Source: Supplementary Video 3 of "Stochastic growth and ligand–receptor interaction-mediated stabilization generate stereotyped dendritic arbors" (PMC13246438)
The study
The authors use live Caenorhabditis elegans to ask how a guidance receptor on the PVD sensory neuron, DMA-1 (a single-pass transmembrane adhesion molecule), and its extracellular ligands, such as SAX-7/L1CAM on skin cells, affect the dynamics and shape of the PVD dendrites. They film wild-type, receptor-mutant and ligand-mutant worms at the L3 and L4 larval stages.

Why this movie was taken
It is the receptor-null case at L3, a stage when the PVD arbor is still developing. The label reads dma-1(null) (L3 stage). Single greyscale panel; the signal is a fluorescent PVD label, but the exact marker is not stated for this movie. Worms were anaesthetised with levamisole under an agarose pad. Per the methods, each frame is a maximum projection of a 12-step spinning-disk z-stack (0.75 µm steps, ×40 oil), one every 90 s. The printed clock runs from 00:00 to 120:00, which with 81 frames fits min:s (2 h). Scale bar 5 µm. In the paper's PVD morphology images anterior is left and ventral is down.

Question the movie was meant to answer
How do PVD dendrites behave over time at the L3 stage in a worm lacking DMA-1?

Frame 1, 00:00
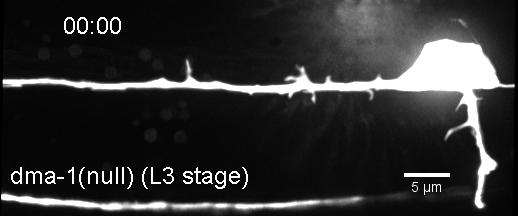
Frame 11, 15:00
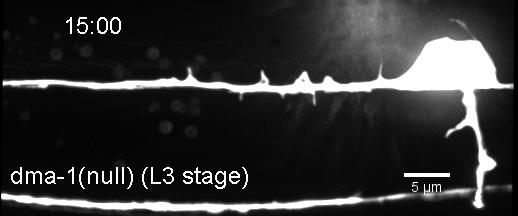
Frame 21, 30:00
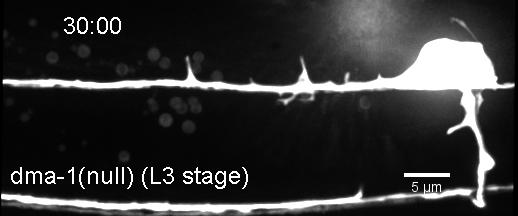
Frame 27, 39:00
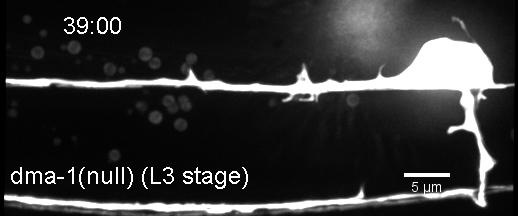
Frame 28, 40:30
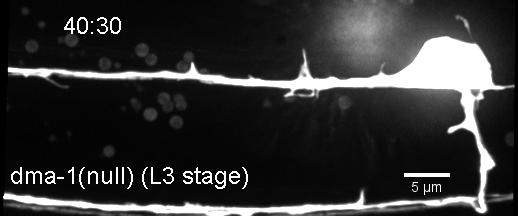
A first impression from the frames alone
A third recurrent growth site fires again after leaving no visible stump. Seen: a dorsal protrusion at this position at 00:00 is absent or indistinguishable from the shaft by 06:00-09:00. A filament of nearly 3 µm then stands there at 13:30. The same place, within the precision of eye measurement, sends out filaments around 37:30, 51:00, 55:30 and 75:00, reaches about 5 µm at 99:00, and still has a spike at 120:00. The earlier argument for reuse rested on two sites that never lost their stump, so residual structure could explain those. Inference: here the site may be remembered by something invisible to this label, such as retained actin regulators, a microtubule or endosome position, or a fixed patch of epidermis.

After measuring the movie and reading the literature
A nerve branch regrows once from near-flat spot
In one worm lacking the receptor DMA-1, a thin protrusion shrank to almost nothing and about ten minutes later a new one appeared at the same spot, but this nearly stump-free gap was seen once, and neither a leftover bulge nor chance is excluded.

What would be needed to show a remembered site was not available: unsaturated data inside the shaft, faster frames, markers for actin or endosomes, and more animals. The clustering test that could be run did not support it.

The worm lacks DMA-1, and its PVD primary dendrite carries short protrusions that come and go. The first reader proposed that a spot just anterior to the soma fires repeatedly after leaving no stump.

One cycle is real: 1 gap, 1 site, 1 movie. A spike at x=378 at 00:00 shrinks to an almost smooth edge from 03:00 to 10:30, and a filament of about 3 µm stands at x=379 at 12:00, made within one 90 s interval. There is no splice there and the neighbouring landmark is steady.

The repetition is not as described. In all 62 later frames measured at this site a bump of at least 2.3 px remains, 10 frames being unmeasurable or dominated by a neighbour. The later filaments at 37:30, 75:00 and 99:00 grow from that stump. The 51:00-55:30 filament starts about 0.5 µm away.

In the gap, the averaged outline keeps a faint maximum at the same place, 0.03-0.06 µm high. Frame by frame it is there in 5 of 6 frames, but in 4 of 6 another bump nearby is larger. So neither a remnant nor its absence is shown.

Among 31 dorsal starts, with the permanent stumps excluded, close pairs were slightly but not significantly more frequent than random (p=0.09-0.21; without this site p=0.05 at the widest distance). Detection and registration are imperfect. The paper counts far fewer branches gained in this genotype, so my events are defined more loosely.

Other movies do not settle it: 0 of 5 confirmed, with only 3 kymographed and the search unvalidated or failed.

The paper counts branches and lengths for this genotype and stage and reports rounds of growth and retraction; start positions are not mapped in what I read. Actin-rich swellings that precede PVD filopodia are published (PMC8290545), though frame 8 here shows no such swelling.

Verdict: one genuine regrowth at the same place. A nearly absorbed stump growing again is the likeliest reading (0.45), with chance close behind (0.35). The cause is untested, and the remembered-site reading is not supported.

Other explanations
(1) Chance reuse, about 0.35. For: clustering not significant when stump-borne events are left out (p=0.09-0.21); rough expectation about 0.05 for one named site in 10 frames, with many sites that could have been picked. Against: close positional match, later persistence, and a mild excess of close pairs (p=0.05 at 5 px even without this site). The paper's own count of branches gained in dma-1(null) L3 is low, about 1 per hour (ED Fig. 1a), far fewer than my 31 threshold events in 2 h; the definitions must differ, and with the paper's rate chance reuse would be less likely. (2) A site remembered by something invisible (actin regulators, endosome, microtubule, skin patch), about 0.12. For: near-flat interval, no clear bulge in frame 4, mild excess of pairs. Against: one gap, one animal, a second start site 0.5 µm away. (3) Sampling or projection artefact, about 0.08: filaments can form in under 90 s, so short ones between frames are missed; a stump along z or inside the saturated edge would not show. Splicing or drift does not explain it (large jump only at frame 28; neighbouring landmark steady).

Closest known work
Nearest opened: PMC8290545 (by keyword): wild-type L3 PVD; swellings with F-actin appear 1-2 min before filopodia emerge, with rounds of growth and pause. Same: a spot on a dendrite is prepared before it launches. Differs: mostly quaternary branches, wild type, and a visible swelling, which frame 8 here lacks. Left as new: only one event, regrowth at the same spot after a near-flat gap in dma-1(null). PMC6168249 (opened by keyword): fly da neurons; actin blobs stall at branch sites about 2 min before branching (83%, n=53); new sites, not reuse. PMC4381785 (opened by keyword): hippocampal dendritic nodes and actin patches that form protrusions; reuse after complete loss not found in passages read. PMC7837678 (opening of abstract only): sequential stochastic growth and retraction in fly dendrites.

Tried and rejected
All listed times as one site: rejected, 51:00-55:30 is a neighbour about 0.5 µm away. Repeated stump-free firing: rejected, 1 gap only. A proven residual stump: also not accepted; other bumps are larger in 4 of 6 gap frames and frame 4 shows no clear peak. Hot-spot clustering: not significant without stump-borne events, though p=0.05 at 5 px without this site. Splice or drift at the gap: rejected. Curvature values of 15-48 px in frames 51-60 at threshold 120 come from background glow and a granule and were discarded. Refire search in other movies unvalidated, crashed for sax-7.

